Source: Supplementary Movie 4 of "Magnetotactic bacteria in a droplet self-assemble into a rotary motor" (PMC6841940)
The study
The authors enclose swimming magnetotactic bacteria (Magnetospirillum gryphiswaldense MSR-1, which carry an internal magnet) in water droplets in hexadecane oil, apply a constant uniform magnetic field, and study how motion depends on cell density, field strength and droplet size. Roughly half of the bacteria are north-seekers and half south-seekers.

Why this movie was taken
It shows the high cell density case (about 10^17 bacteria per cubic metre), without and then with the field. Single panel, phase contrast, x40, equatorial plane of one droplet of radius 55 µm resting on the chamber floor; the average image has been subtracted. No fluorescence: the grey texture inside the droplet is the bacterial suspension, too dense to resolve single cells. Beads of about 1 µm in the surrounding oil serve as flow tracers. "B=0" means field off; a red arrow labelled B gives the direction of the field (4 mT, in the image plane). Clock in seconds, 0 to 21.36 s; recorded at 25 Hz. Scale bar 20 µm.

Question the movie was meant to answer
How do the bacteria inside the droplet, and the oil outside it, move without and with the magnetic field?

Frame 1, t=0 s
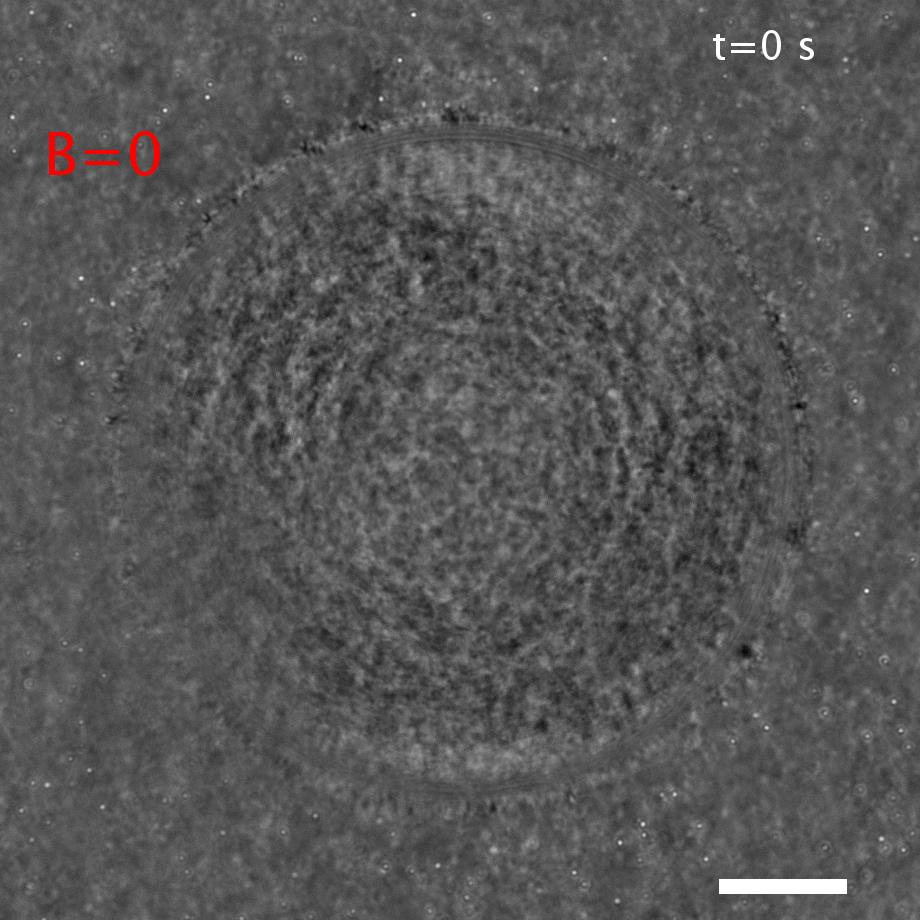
The droplet is a closed pool of swimming *Magnetospirillum*, holding roughly 70,000 cells at the stated density and radius. The cells therefore sit only about 2 µm apart, less than a typical body length, so each swims in its neighbours' flow and often touches them. From other work, this spirillum is driven by a rotary flagellum at each pole, and its chain of magnetite-filled magnetosomes makes the body a compass needle. A field of 4 mT exerts a torque that should overwhelm thermal reorientation, but it does not pull the cell along: propulsion comes from the flagella, and north- and south-seekers should swim opposite ways along the same axis. The experiment asks whether this imposed alignment, together with crowding and a curved wall, organises the cells' motion, and whether that motion is passed across the interface to the oil.

With the field off, the suspension fills the droplet as a patchy texture that is not drawn out along one axis. Pale caps lie just inside the wall at the two ends of the field axis used in this experiment. Because the movie's average is subtracted, they show only that these regions look different now from their average over the recording, not how many cells they hold. Some streaks follow arcs parallel to the wall, which could reflect cells guided by confinement or simply the droplet's optics. The tracer beads are scattered through the oil; one frame cannot show whether cells or oil are circulating.

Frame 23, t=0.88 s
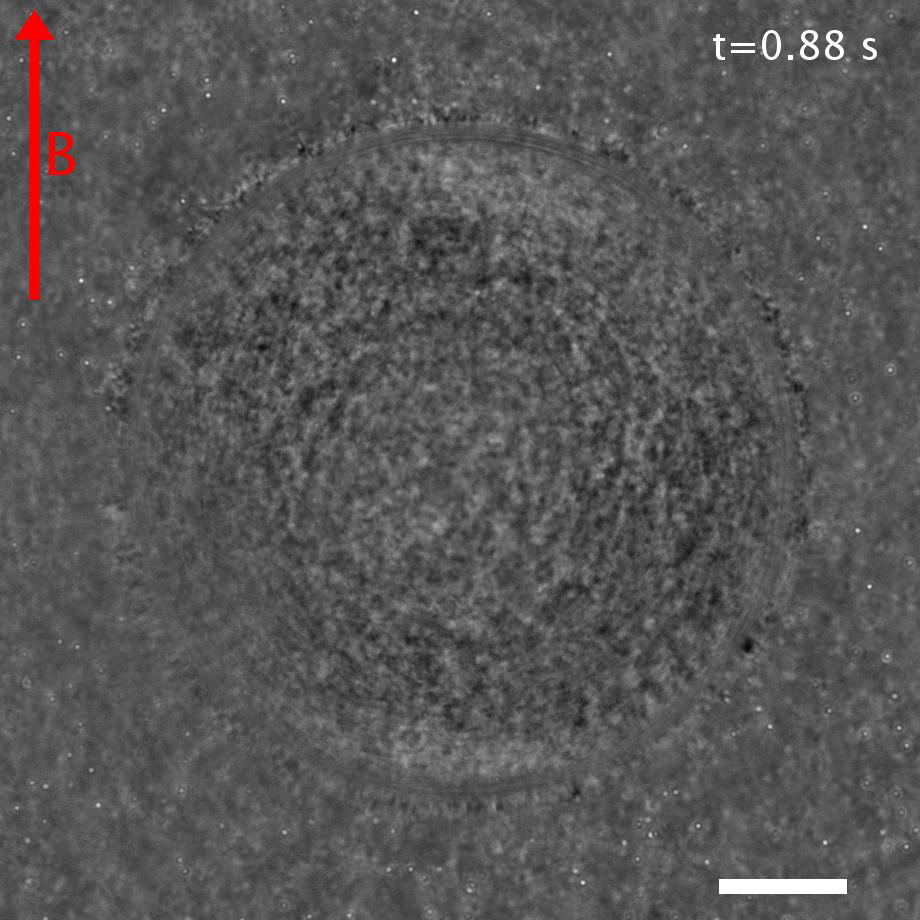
With no field, the *Magnetospirillum* stir the droplet without settling into one shared course. The suspension's grain is mostly replaced within 0.12 to 0.16 s, about as fast as expected when swimmers covering tens of micrometres per second cross the focal plane. Averaged over the interior, the texture drifts neither clockwise nor anticlockwise, so the cells' pushes cancel across the droplet. The wall-parallel arcs fade and return all the same, so they can exist without any circulation and probably owe much to the curved wall or to droplet optics; single cells cannot be followed here.

This disorder cancels at the interface too. Most tracer beads that can be matched shift by only about half a micrometre in different directions, roughly what Brownian motion would give in hexadecane, so the oil shows no sustained circulation.

The field has come on at about 0.84 s. Its torque on the magnetosome chains should turn cells within roughly 0.1 s, but no axial pattern or rotation is visible yet, and the pale caps at both field-facing poles are unchanged. Collective flow, if it develops, would require cells to swim and redistribute after aligning.

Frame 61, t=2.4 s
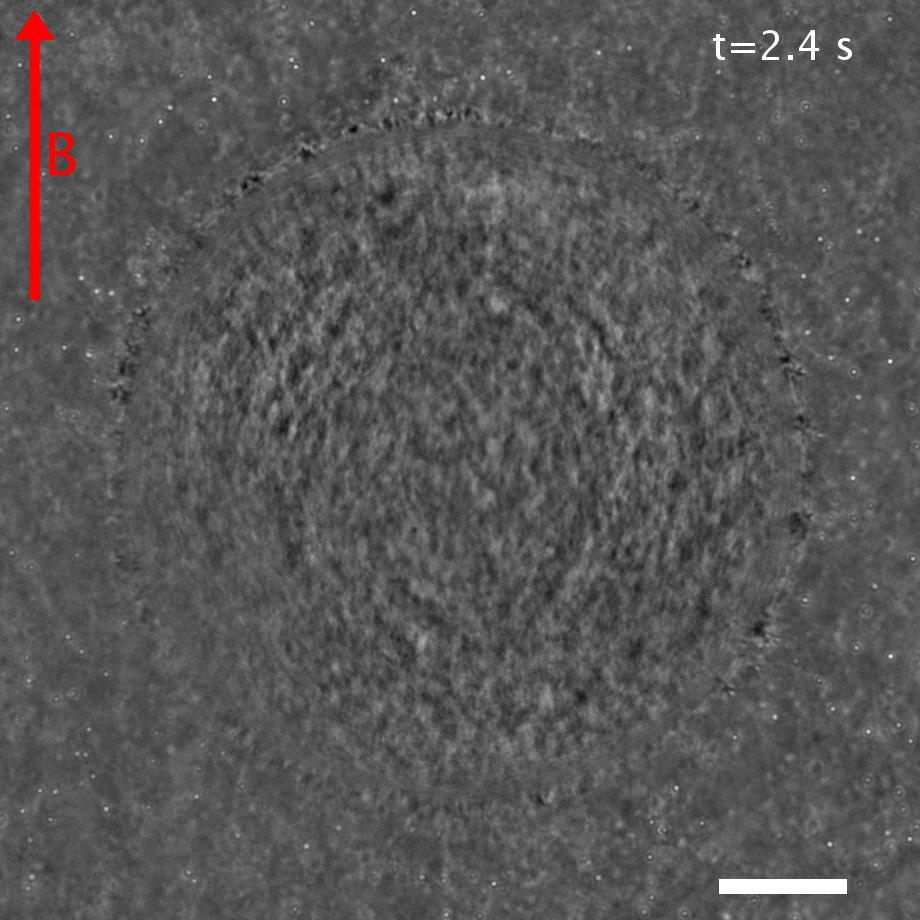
The *Magnetospirillum* have taken on the field's axis and have already begun to turn together. From about 1.0 s the isotropic grain is drawn out into streaks along B, and this order levels off by about 1.7 s, as expected once magnetic torque holds the magnetosome chains. A single free cell should align faster, so crowding, or the coil's rise time, may set the pace. Almost in step, between 1.1 and 1.5 s, the suspension's texture in the inner 40 µm starts to drift clockwise at 3 to 4 µm/s, the first net vortex. Streaks lean along the wall on the flanks, while their mean direction stays close to B.

The droplet surface does not follow as one piece. The interface on the field-arrow flank creeps clockwise at about 2 µm/s, but at the pole opposite the arrowhead it runs anticlockwise at 3 to 5 µm/s, and more weakly so at the arrowhead pole. Seekers pressed against the wall near each pole and swimming along it could drive such counterflow. The oil as a whole does not yet rotate either way.

The pale caps at both field-facing poles fade from about 1.9 s, a delay that fits cells swimming tens of micrometres toward the poles, although average subtraction prevents reading brightness as cell number.

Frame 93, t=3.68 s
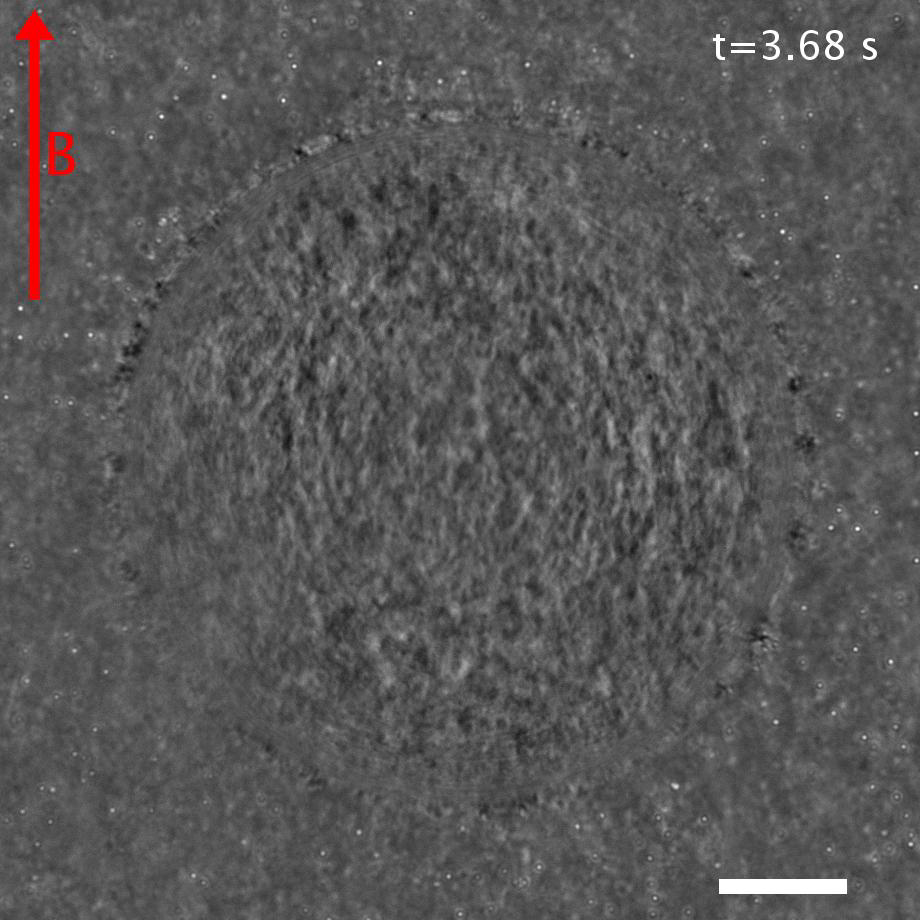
The aligned *Magnetospirillum* now begin to pass their vortex to the oil. Inside, the texture drifts clockwise at about 4 µm/s. On the flank beside the field arrow, beads near the equator move about 2 µm along B in 1.28 s; on the opposite flank, dark bodies at the interface slide about 2 to 3 µm against B, and beads farther out drift the same way more slowly. Opposite motion on the two sides rules out stage drift.

The poles run the other way. At the pole opposite the arrowhead, interface and nearby oil move anticlockwise, the surface at about 3 to 6 µm/s and the oil at 1 to 2.5 µm/s, and the arrowhead pole shows a weaker counterflow. Averaged round the rim, the oil is therefore only just turning clockwise.

Flagella probably power both parts: seekers held at the wall near the poles swim along it, dragging the interface one way, while the suspension farther in is driven the other. A large clockwise core with counter-running polar patches fits this better than a droplet turning as one body.

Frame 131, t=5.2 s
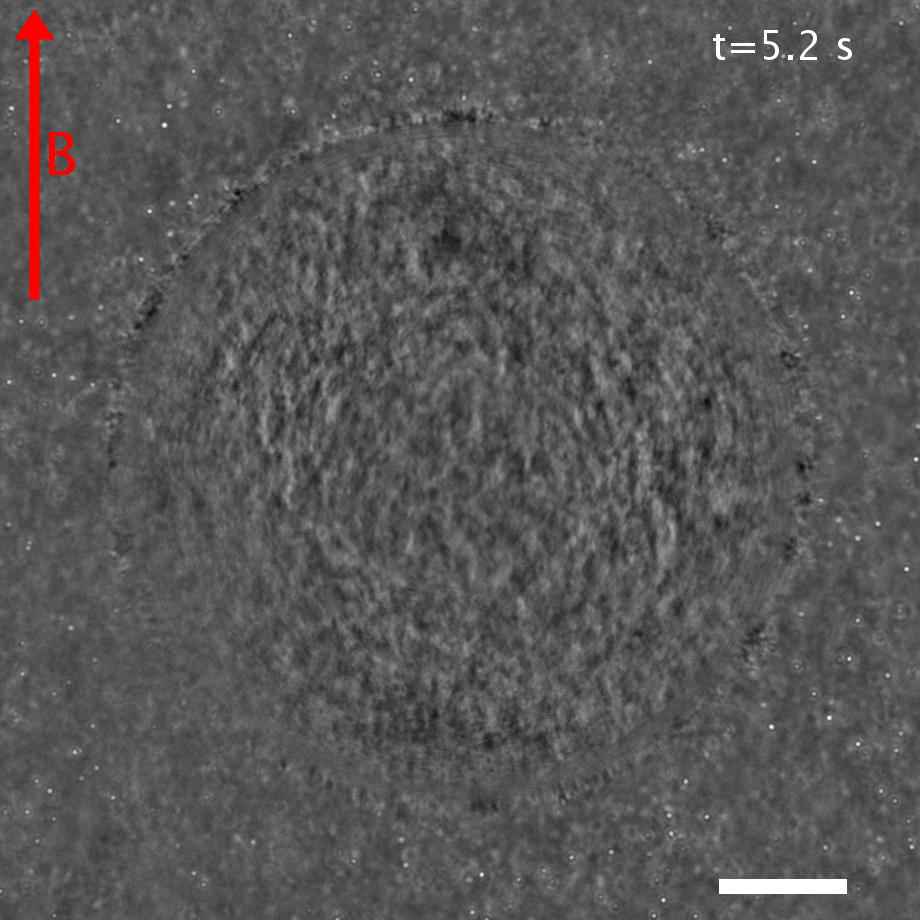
The *Magnetospirillum* vortex speeds up, and the oil follows. The texture inside now drifts clockwise at about 6 µm/s. The interface moves about 4 µm/s along B on the field-arrow flank and 2 to 3 µm/s against B on the opposite flank, and matched beads on the arrow flank move about 2.5 to 4 µm along B in 1.5 s. Two beads well away from the droplet hardly move, so the drive comes from the droplet, not stage drift. The surface at the pole opposite the arrowhead still runs anticlockwise, at roughly 3 to 9 µm/s, but the flanks now outweigh it.

Dark patches have replaced the pale caps near both field-facing poles, perhaps where opposite seekers accumulate. The streaks again form concentric arcs, but such arcs were present before the field, so they are not evidence of the vortex; the drifting texture is.

Flagella can stir the droplet, but free swimmers exert no net torque. The field probably supplies the oil's net torque, through magnetosome chains held off B, on average anticlockwise if the oil is turned clockwise.

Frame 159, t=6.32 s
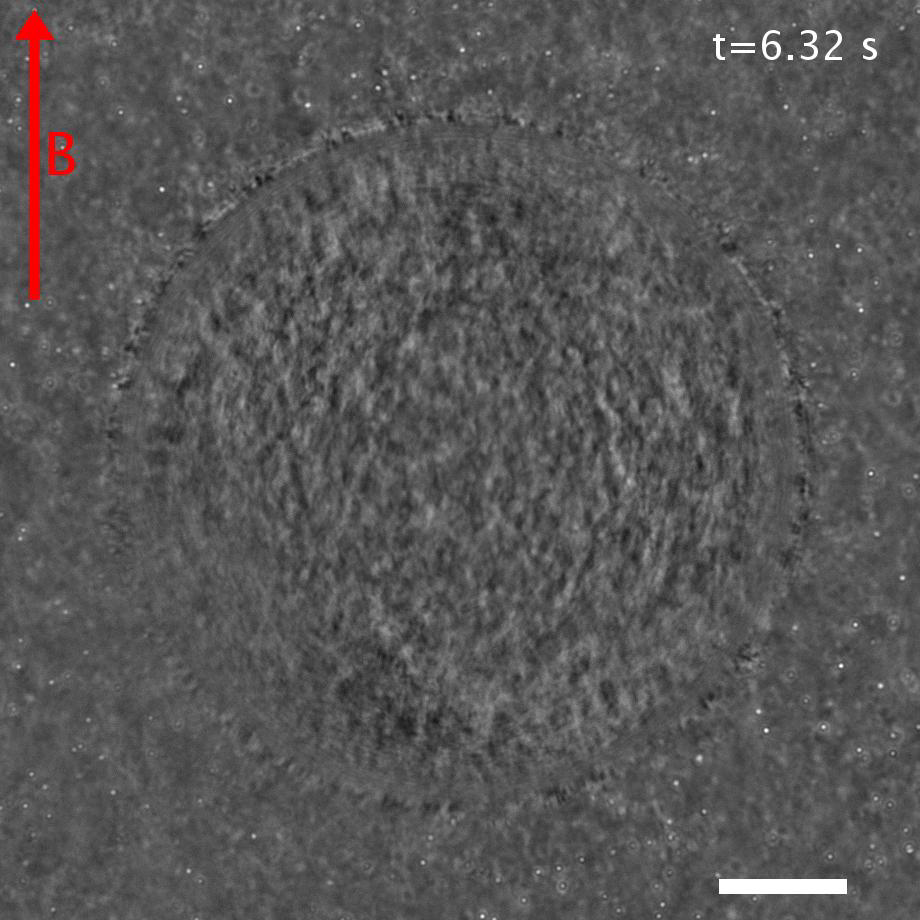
The *Magnetospirillum* vortex is still gaining speed instead of fading after a first burst. The texture inside drifts clockwise at about 8 µm/s, up from 6. Matched oil beads on the field-arrow flank move about 2.5 to 4 µm along B in 1.12 s; those on the opposite flank move about 1.5 to 2 µm against B, curving inward below the equator as the flow follows the rim. Dark bodies on the interface shift 2.5 to 5 µm in the same sense. Oil at this scale has no useful inertia, so the cells and field must supply torque continuously. Net oil rotation has grown with the core, although the surface at the pole opposite the arrowhead still slips anticlockwise.

Inside, the dark patch at that pole drifts several micrometres clockwise of the axis and stays there; its partner leans weakly the same way, within frame-to-frame flicker. If these are crowded cells, the vortex probably carries them sideways while magnetically guided swimming turns them back along the wall toward the pole. Cells lying along the wall there would lean anticlockwise of B, giving the clockwise torque the oil needs, and their wall-hugging return would drag the interface anticlockwise. Lensing and average subtraction limit what the patches reveal.

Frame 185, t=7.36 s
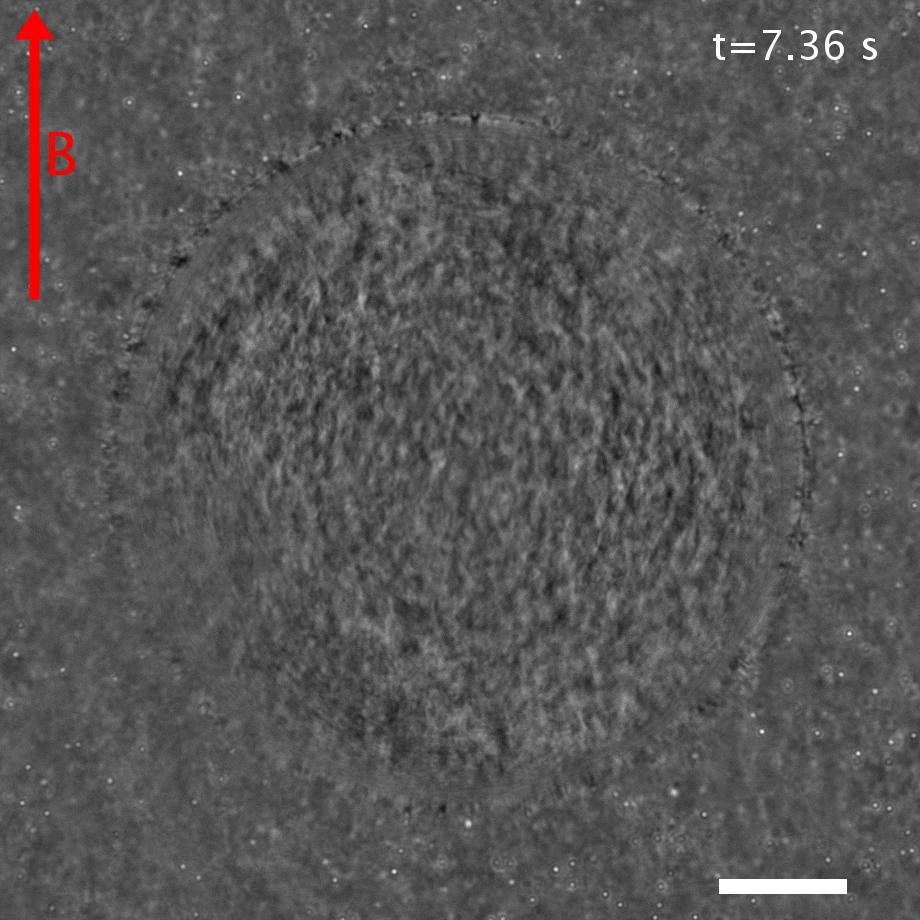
The *Magnetospirillum* rotor levels off: the texture inside drifts clockwise at about 8.5 µm/s, hardly faster than before, so cells and field appear to be in a sustained balance. On the field-arrow flank, an oil bead close to the interface travels about 4 µm clockwise in 1.04 s, while others farther out manage less. On the opposite flank, likely matches move 1 to 2 µm against B. The flow is uneven round the rim because the flanks carry it clockwise while the surface at the pole opposite the arrowhead runs anticlockwise.

The cells' tilt need not be visible. Taking typical hexadecane viscosity and an average MSR-1 magnetic moment of 2.4 × 10⁻¹⁶ A m² (PMC5472611), I estimate that an average tilt of half a degree to one degree across 70,000 cells would balance the oil's drag; floor friction would raise this.

Both polar dark patches lie clockwise of the axis at the end, but they still flicker, so a steady sideways displacement of crowded cells remains probable rather than shown.

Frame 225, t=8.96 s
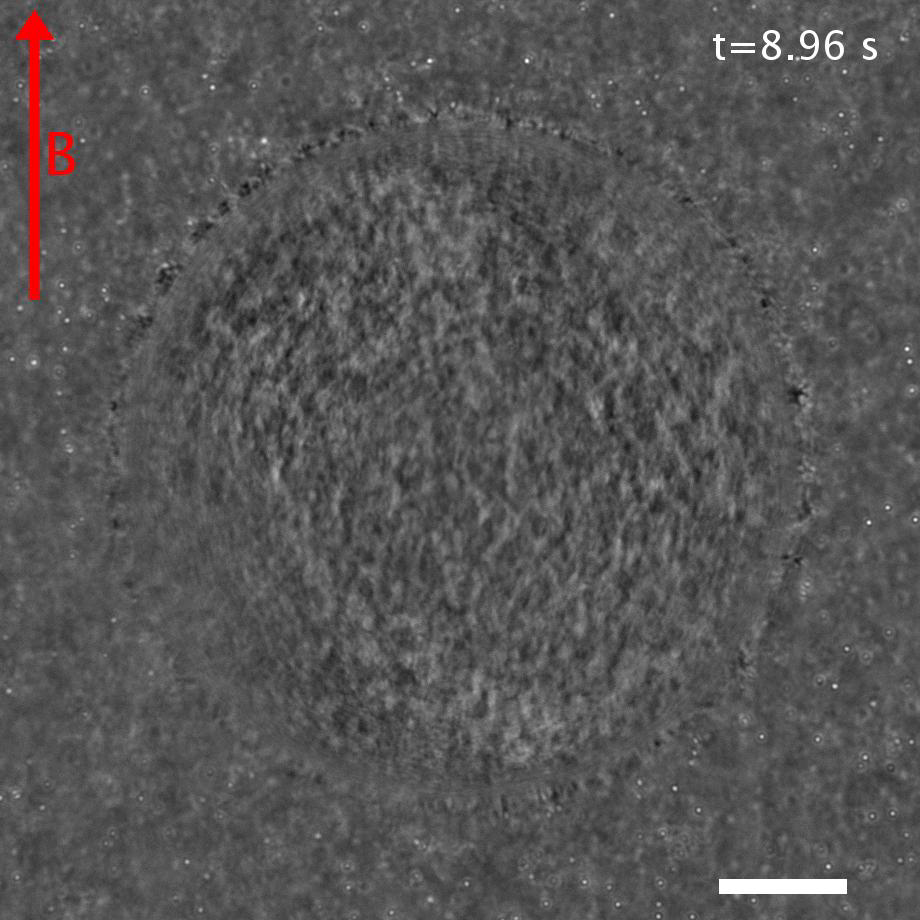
The *Magnetospirillum* rotor is at its fastest so far, and its internal pattern holds its place while fluid moves past. The texture inside drifts clockwise at nearly 9 µm/s some 25 to 30 µm from the centre, about 20 s per turn. The surface is slower: 6 to 8 µm/s along B on the field-arrow flank, about 2.5 to 3 µm/s against B on the other, where a dark body slides about 3.5 µm in 1.6 s. So only a small share of the cells' swimming speed emerges at the interface.

At each sampled moment, the dark patches at both field-facing poles lie clockwise of the axis, each with a paler neighbour on its anticlockwise side. If the patches reflect crowding, the vortex probably sweeps seekers off the poles while they swim back along the wall. Averaged over several seconds, streaks lean about 10° anticlockwise of B in the sectors just clockwise of each pole, but only about 5° clockwise in the mirror sectors. That imbalance has the right sign to turn the oil clockwise, although the wall or optics may bias it. At the pole opposite the arrowhead the interface keeps running anticlockwise, at 5 to 9 µm/s, as returning cells would drive it.

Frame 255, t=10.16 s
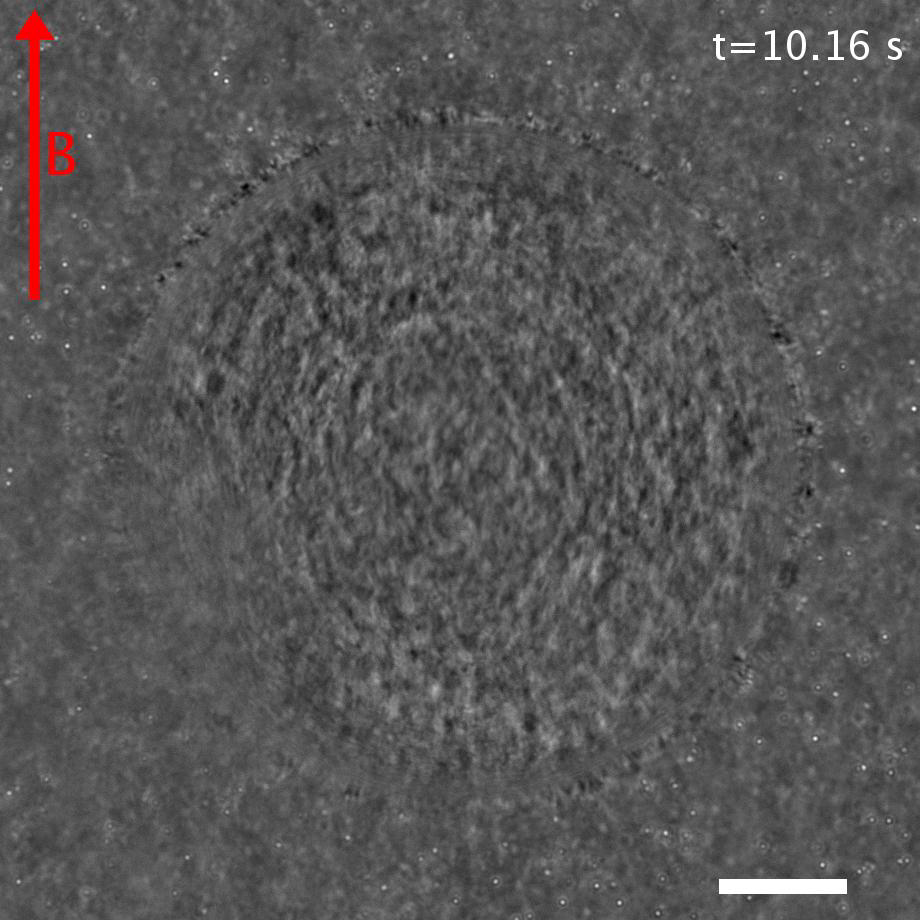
The *Magnetospirillum* rotor keeps turning clockwise, with the texture inside drifting at about 8 µm/s. The interface on the flank away from the field arrow slides about 4 to 6 µm against B in 1.2 s, fastest between the equator and the arrowhead; on the arrow flank the interface moves 5 to 6.5 µm/s along B, and oil beads near the droplet about 4 µm/s. Both poles now run the other way. At the pole opposite the arrowhead, interface and nearby oil move anticlockwise at roughly 2 to 8 µm/s, and stretches of the arrowhead pole's surface have also turned anticlockwise.

A dark patch strengthens on the anticlockwise side of the arrowhead pole while the clockwise one persists, so the one-sided displacement I described now looks too simple. Cells may gather, disperse and regroup near the poles, and the renewed counterflow there is probably driven by them, without interrupting the core's rotation.

From about 9.4 s, concentric arcs build up around the droplet's centre, including stretches that cross the field axis. Cells held along B would not draw such arcs by their orientation alone; similar arcs appeared before the field, so droplet optics or confinement is a likelier source than sheared bands of cells.

